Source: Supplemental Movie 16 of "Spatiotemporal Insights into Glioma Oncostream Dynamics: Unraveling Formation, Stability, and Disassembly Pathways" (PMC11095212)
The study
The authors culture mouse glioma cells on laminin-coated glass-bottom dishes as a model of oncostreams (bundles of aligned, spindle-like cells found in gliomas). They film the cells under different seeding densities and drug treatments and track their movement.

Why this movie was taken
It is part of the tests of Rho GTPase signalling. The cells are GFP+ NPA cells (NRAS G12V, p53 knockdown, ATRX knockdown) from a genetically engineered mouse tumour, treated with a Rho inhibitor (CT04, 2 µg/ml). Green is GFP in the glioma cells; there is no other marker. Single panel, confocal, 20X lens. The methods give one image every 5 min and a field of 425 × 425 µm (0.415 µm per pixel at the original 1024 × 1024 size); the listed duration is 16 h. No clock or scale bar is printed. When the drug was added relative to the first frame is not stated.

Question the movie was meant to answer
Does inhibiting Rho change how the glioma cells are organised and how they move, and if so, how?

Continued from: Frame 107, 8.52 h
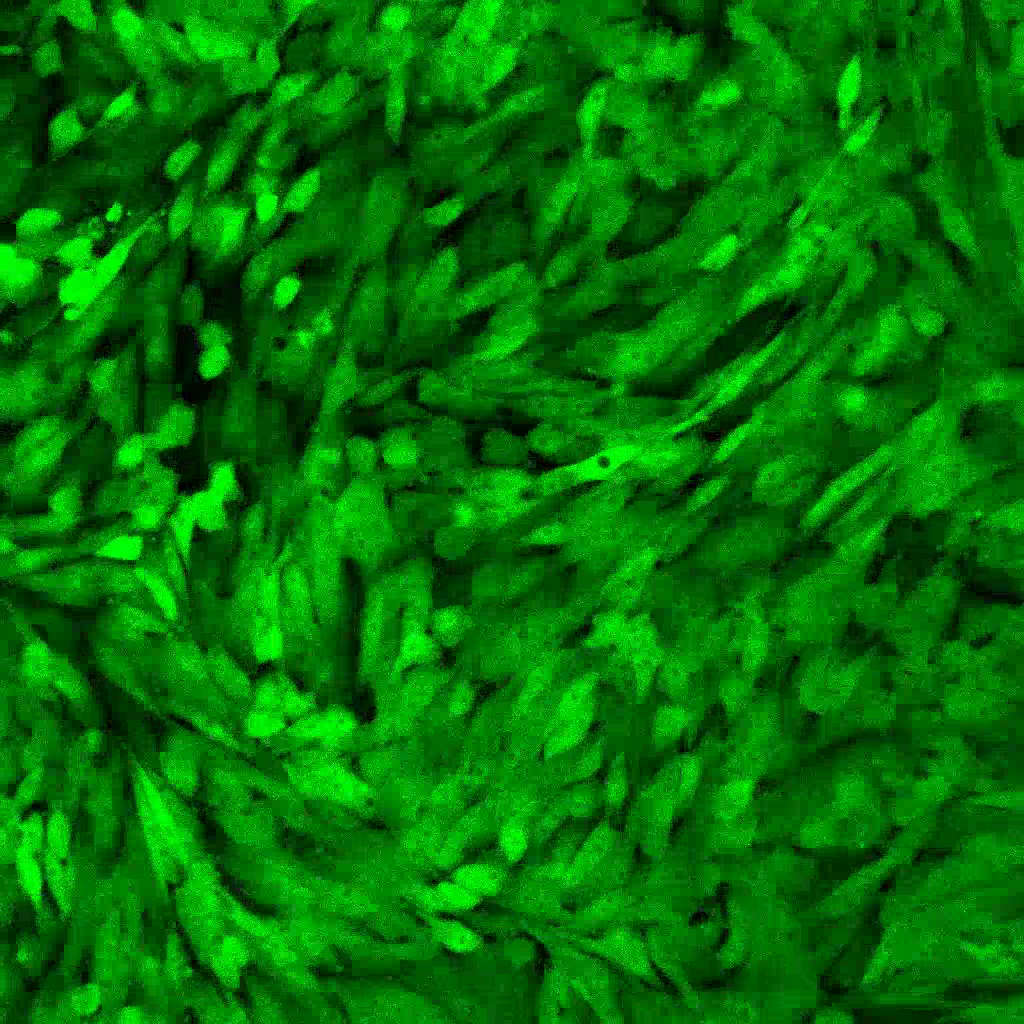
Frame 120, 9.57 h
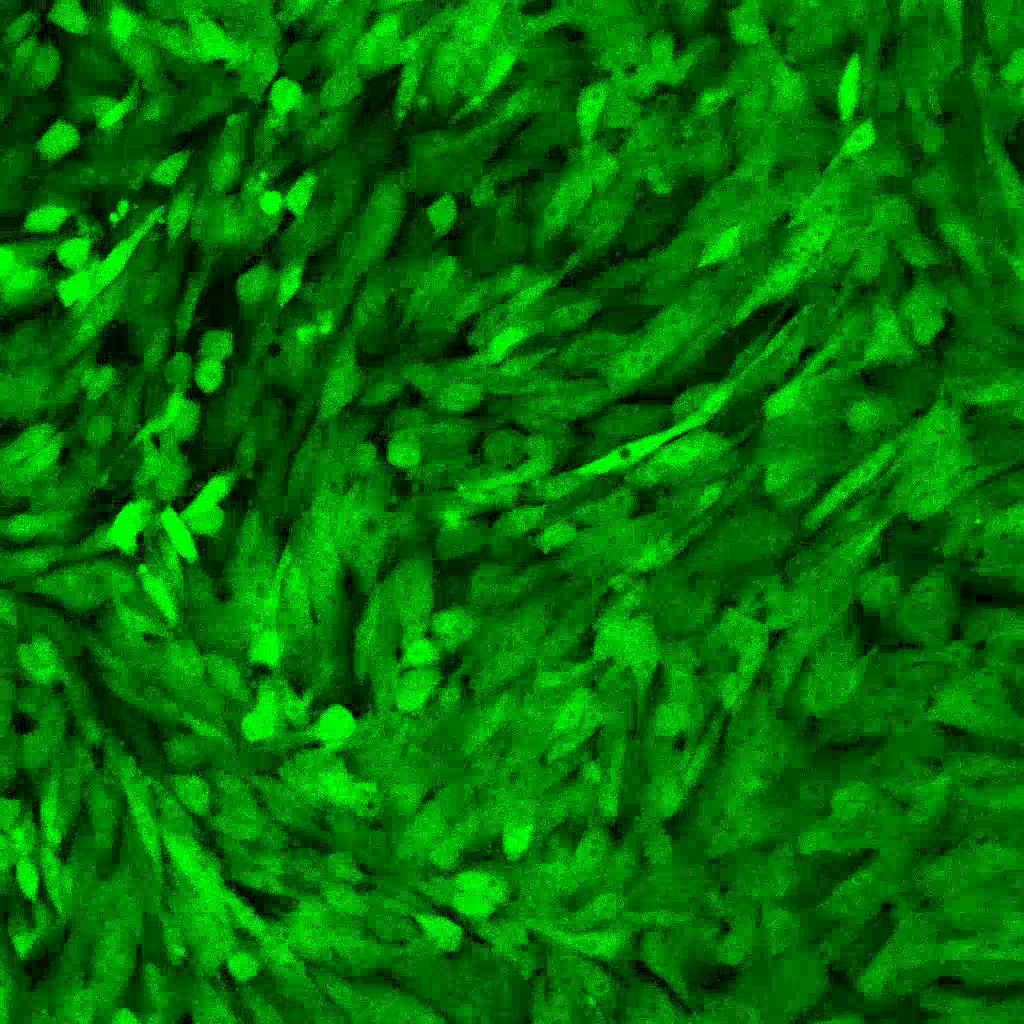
The glioma sheet keeps its streams while cells at the domain boundary break their brief contact. The dome-shaped cell and the spindle beneath it draw into one slanted outline by 8.84 h, then a gap separates them by about 9.2 h. The lower body is now a short rod; the upper one has two lobes, possibly two overlapping cells. This separation argues against fusion and fits transient adhesion.

In the steep flank, the compact drop-shaped cell crawls. It touches the blocky neighbour by 8.5–8.6 h, elongates from about 8.7 h, and by 9.57 h has slid up along that neighbour's side into the dark space, drawing out a thin tail behind it from about 9.25 h. Its neighbour's flank probably guides it. A long, fine tail left behind an advancing body is what weak Rho–myosin retraction would produce, but firm laminin adhesion could do the same.

In the main stream, a thin bright link joins the spotted cell and its partner again from about 8.7 h; either cell could own it, so such links form and break reversibly. Lower in the boundary, a lobed cell becomes a smooth sphere between 9.49 and 9.57 h. Mitotic rounding usually uses RhoA–ROCK contractility, so division would suggest residual Rho activity, but detachment could look the same.

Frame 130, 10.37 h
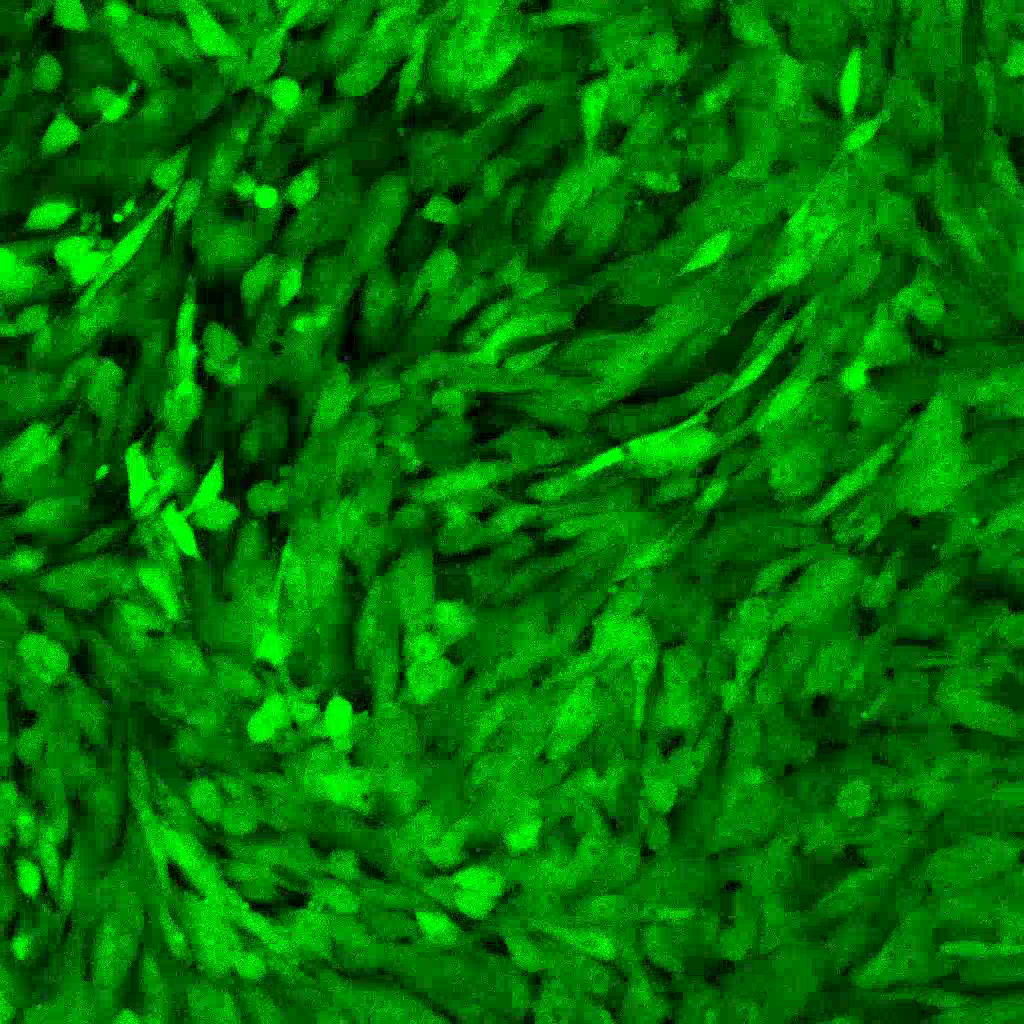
The glioma sheet keeps its streams while cells in the steep flank build a chain across the dark space. A slender spindle slides down into the space from above, passes over a round cell, and by about 10.05 h meets the crawling cell that came up from below. By 10.37 h they form one bright, upright column. Its neighbours' tracks or packing probably guide the meeting, and the column is a chain of overlapping cells rather than one cell.

The crawling cell still carries its trailing tail, roughly 40 µm long at 9.73 h and about 20 µm by 10.05 h. The tail thins at 10.29 h and is lost by 10.37 h. It therefore takes over half an hour to withdraw; slow retraction would fit weakened Rho–myosin contraction, but it does finish, through residual activity or adhesion loss.

At the domain boundary, the two-lobed body now looks like a pointed cell beside a rounder one, favouring overlapping neighbours. The blocky cell beside them becomes tall and angular after 10.21 h, as a nearby round pair turns dim and irregular; a focus change could contribute.

The smooth sphere becomes angular by about 10.2 h without resolvable daughters, weakening my mitotic suggestion and favouring transient rounding and re-spreading.

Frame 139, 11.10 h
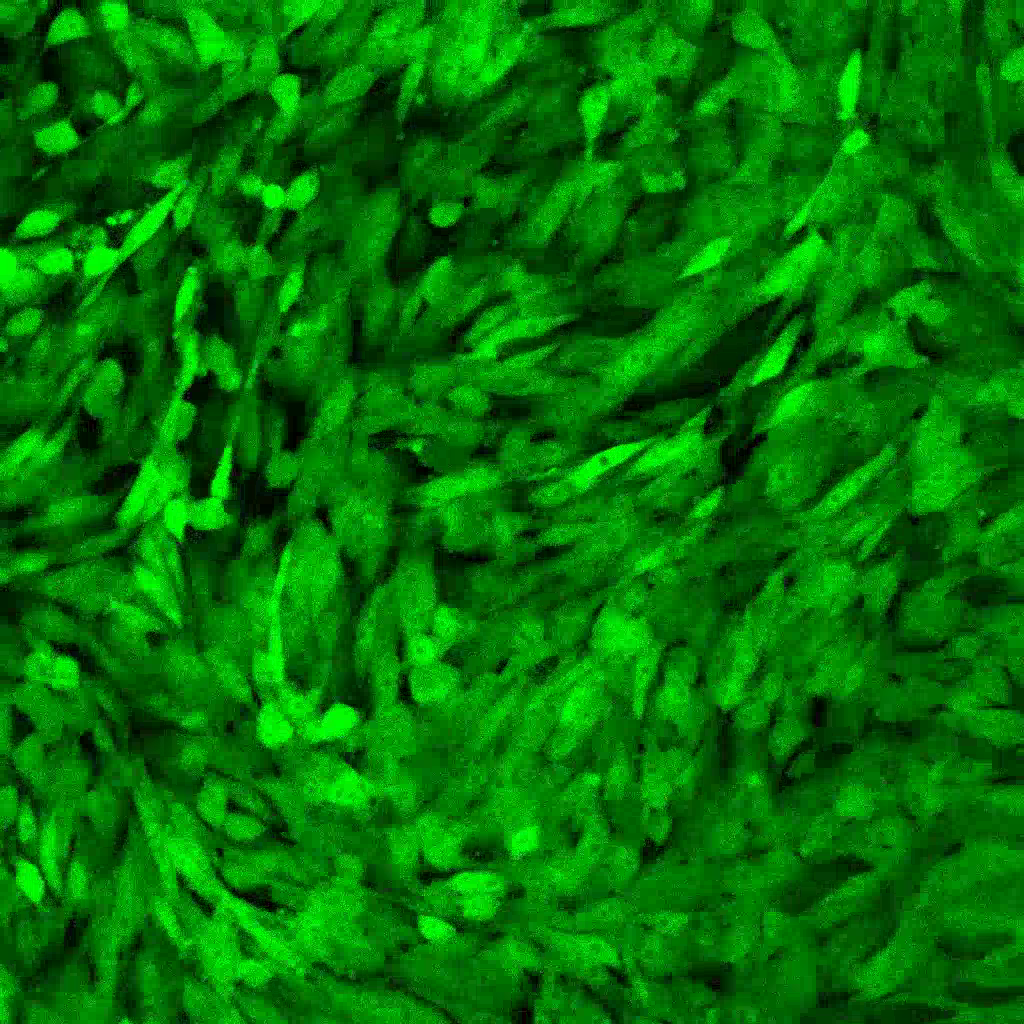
The glioma sheet keeps its streams while cells in the steep flank line up end to end across the dark spaces. The upright column develops a narrow waist by 10.77 h, and its lower part reaches the angular cell below by 11.10 h, lengthening the chain. That angular cell broadens with ragged edges at 10.61 h, then narrows along the same slant. Beside it, the pointed cell draws out a slender tip toward a faint strand leading to the next spindle. Contact guidance along neighbours or their laminin tracks could build such chains.

At the far edge of this flank, a bright lobed cell resolves into two smooth bodies by 10.69–10.77 h, either daughters or overlapping neighbours.

In the main stream, the long bright link between two spindles is lost by 10.5–10.6 h; the upper cell then shortens to a compact spindle. This looks like tail release and retraction, so any Rho inhibition has not abolished it. The dark space beside them, already present along the stream axis, begins to widen as the link goes, from roughly 250 µm² at 10.37 h to 630 µm² at 11.10 h, as if the released cell had been holding its edge.

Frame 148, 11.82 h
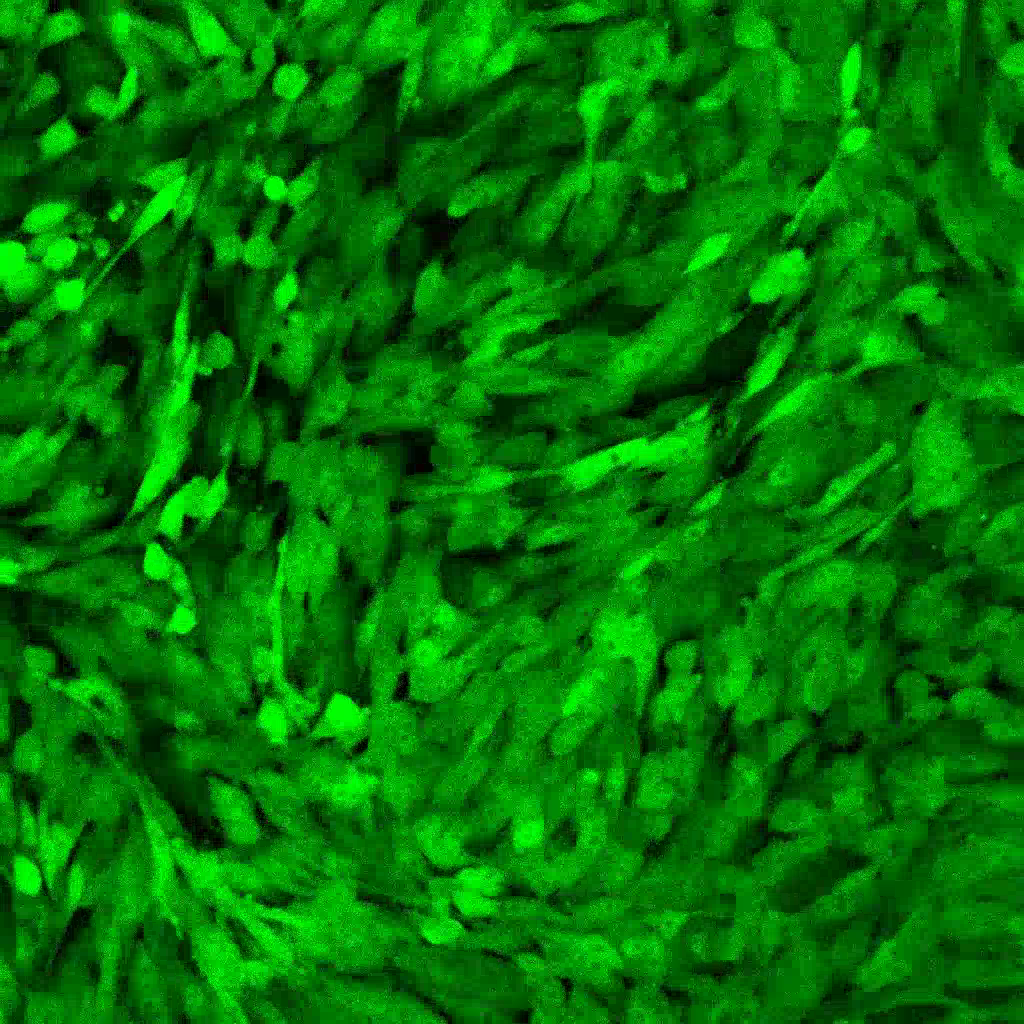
The glioma sheet keeps its streams while the steep-flank chain consolidates and its lower end breaks away. From about 11.4 h the angular cell and those above straighten into one slender column with barely visible boundaries. Neighbours or laminin tracks probably guide this alignment, and the merged outline is more likely overlap than fusion. The compact cell at its foot separates from the column by 11.58 h and forms a curved bridge with the pointed cell beside it, so chain contacts are exchanged rather than fixed.

Just below, a fan-shaped cell, or an overlapping pair, brightens and contracts, leaving two compact lumps about 27 µm apart joined by a thin strand by 11.74 h. Cells pulling apart, or one body collapsing around an unretracted process, could explain this; no preceding sphere supports division.

In the main stream, a wedge-shaped cell rounds into an ovoid, and the spotted cell again abuts its partner. Shape retraction persists, without establishing how much Rho activity remains.

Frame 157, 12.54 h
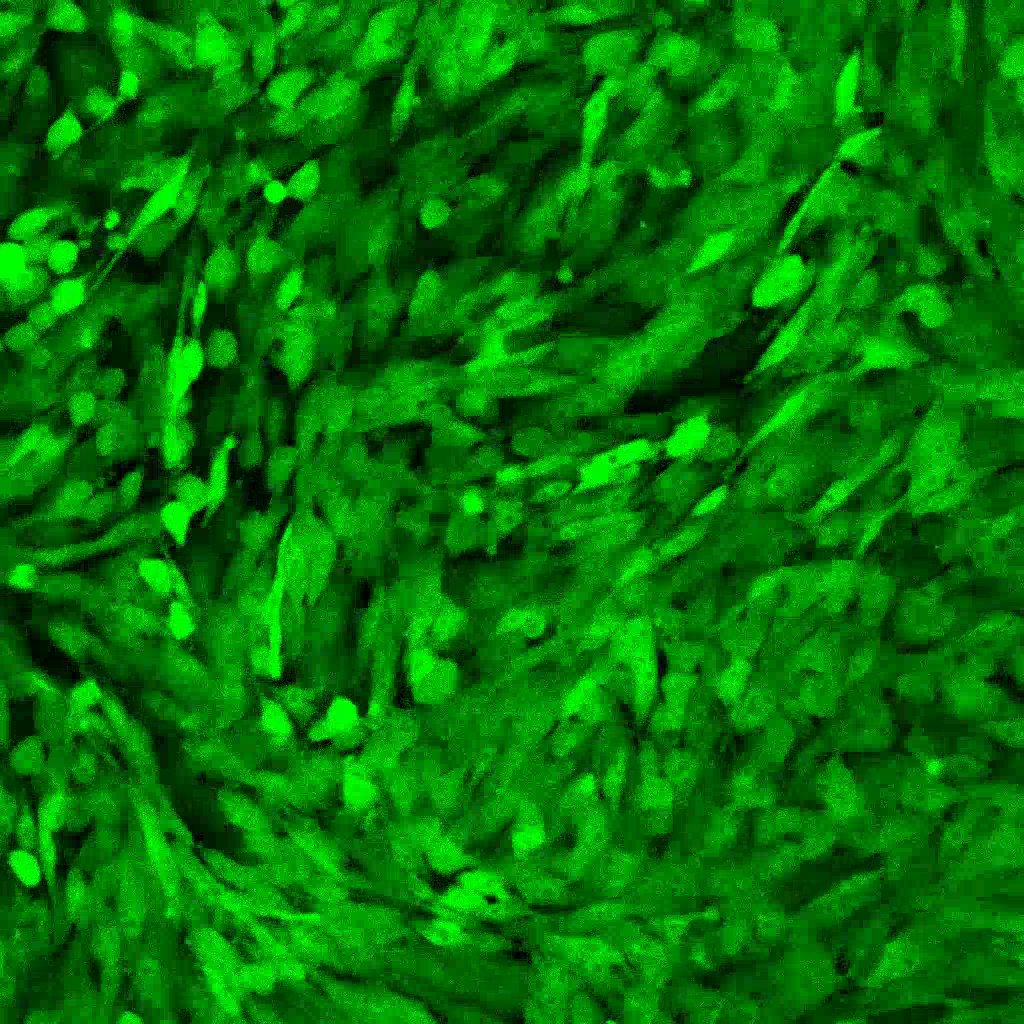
The glioma sheet keeps its streams, but the steep-flank column withdraws from below. Its tapered lower end becomes blunt by 12.06 h and rises about 20–25 µm overall; by 12.54 h the column is a compact upper body with a lumpy tail. Its consolidation was therefore transient, and separate cells re-emerging would support overlap over fusion. Residual Rho–myosin contraction or failing adhesion under tension could drive this. A small elongated body beside its upper strand from 12.38 h could be a fragment or another cell entering focus. The curved bridge below also opens, as its pointed cell narrows into an upright spindle and loses its faint upward strand.

More round cells now stand out around this flank, and nearby an elongated cell becomes a small sphere between about 12.2 and 12.54 h. Weakened adhesion, mitotic rounding or focus could contribute. In the main stream, the spotted cell and its partner separate again, the partner becoming ovoid.

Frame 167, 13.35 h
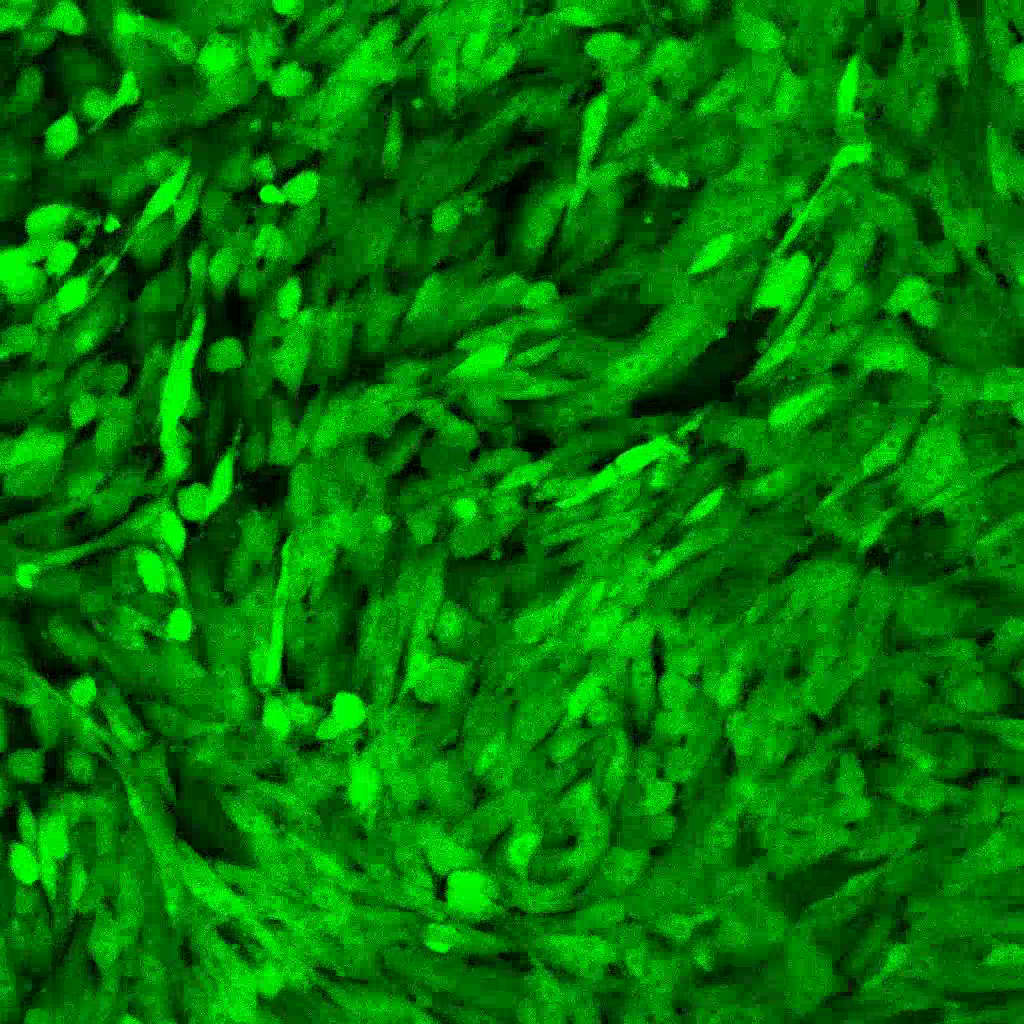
The glioma sheet keeps its streams, but a main-stream cell is lost. The spotted cell's ovoid partner puts out beads by 12.94 h and is gone by 13.03 h, leaving a dark hole and, over the next 15 minutes, small bright fragments. Blebbing and break-up this fast are best explained by cell death. The spotted cell beside it narrows into a slender spindle along the stream axis from about 12.9 h and extends toward the vacated place, so a neighbour may re-spread into space freed by the death. One death cannot be assigned to the drug.

The steep-flank column extends again, making its withdrawal reversible. The upper body first smooths into a tapered spindle beneath two thin strands. One strand brightens and thickens from about 13.1 h, and by 13.35 h body and strand form one slender, upright outline. Cytoplasm may be refilling an old process, or another cell may be sliding down it; contact guidance fits both. The small body beside the strand is no longer distinct by 12.70 h, so it may have been a bulge on that process rather than a fragment.

Near the lower boundary, two adjoining bright bodies with a dark gap between them close up into one smooth block. A round cell beside the steep flank becomes ragged and dim, which could mean re-spreading, death or leaving focus.

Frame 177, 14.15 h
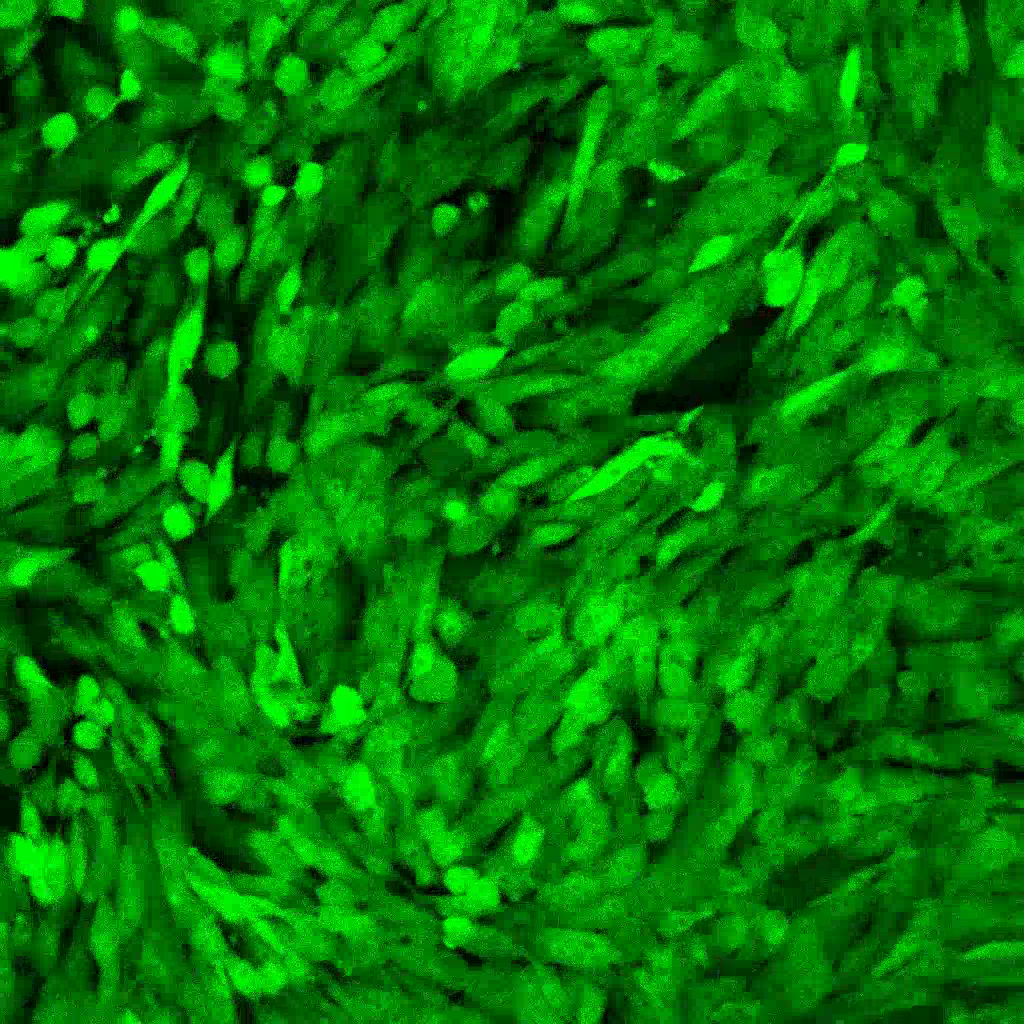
The glioma sheet keeps its streams, but more members now round up, especially in the steep flank. The pointed cell at the foot of the column becomes a smooth sphere by about 13.9 h, while the long process from its far neighbour shortens. Lower in this flank, one compact round cell becomes two adjoining bodies between 13.75 and 13.91 h, beside a further cell that rounds by 14.07 h. Rounding followed by splitting would fit division, and cytokinesis normally needs RhoA, but a neighbour coming into focus could look the same. Weakened adhesion, possibly favoured by Rho inhibition, could also round such cells.

The column resolves into a bright upper spindle and a dimmer, broader body below, supporting a chain of overlapping cells over cytoplasm refilling one process. At the domain boundary, a long upright spindle loses its bright column by about 13.9 h, leaving a triangular remnant, probably through retraction.

Near the lower boundary, the smooth block becomes lobed by 13.75 h, then resolves into two bodies. It had formed from two bodies closing a gap, so this is neighbours parting again rather than division.

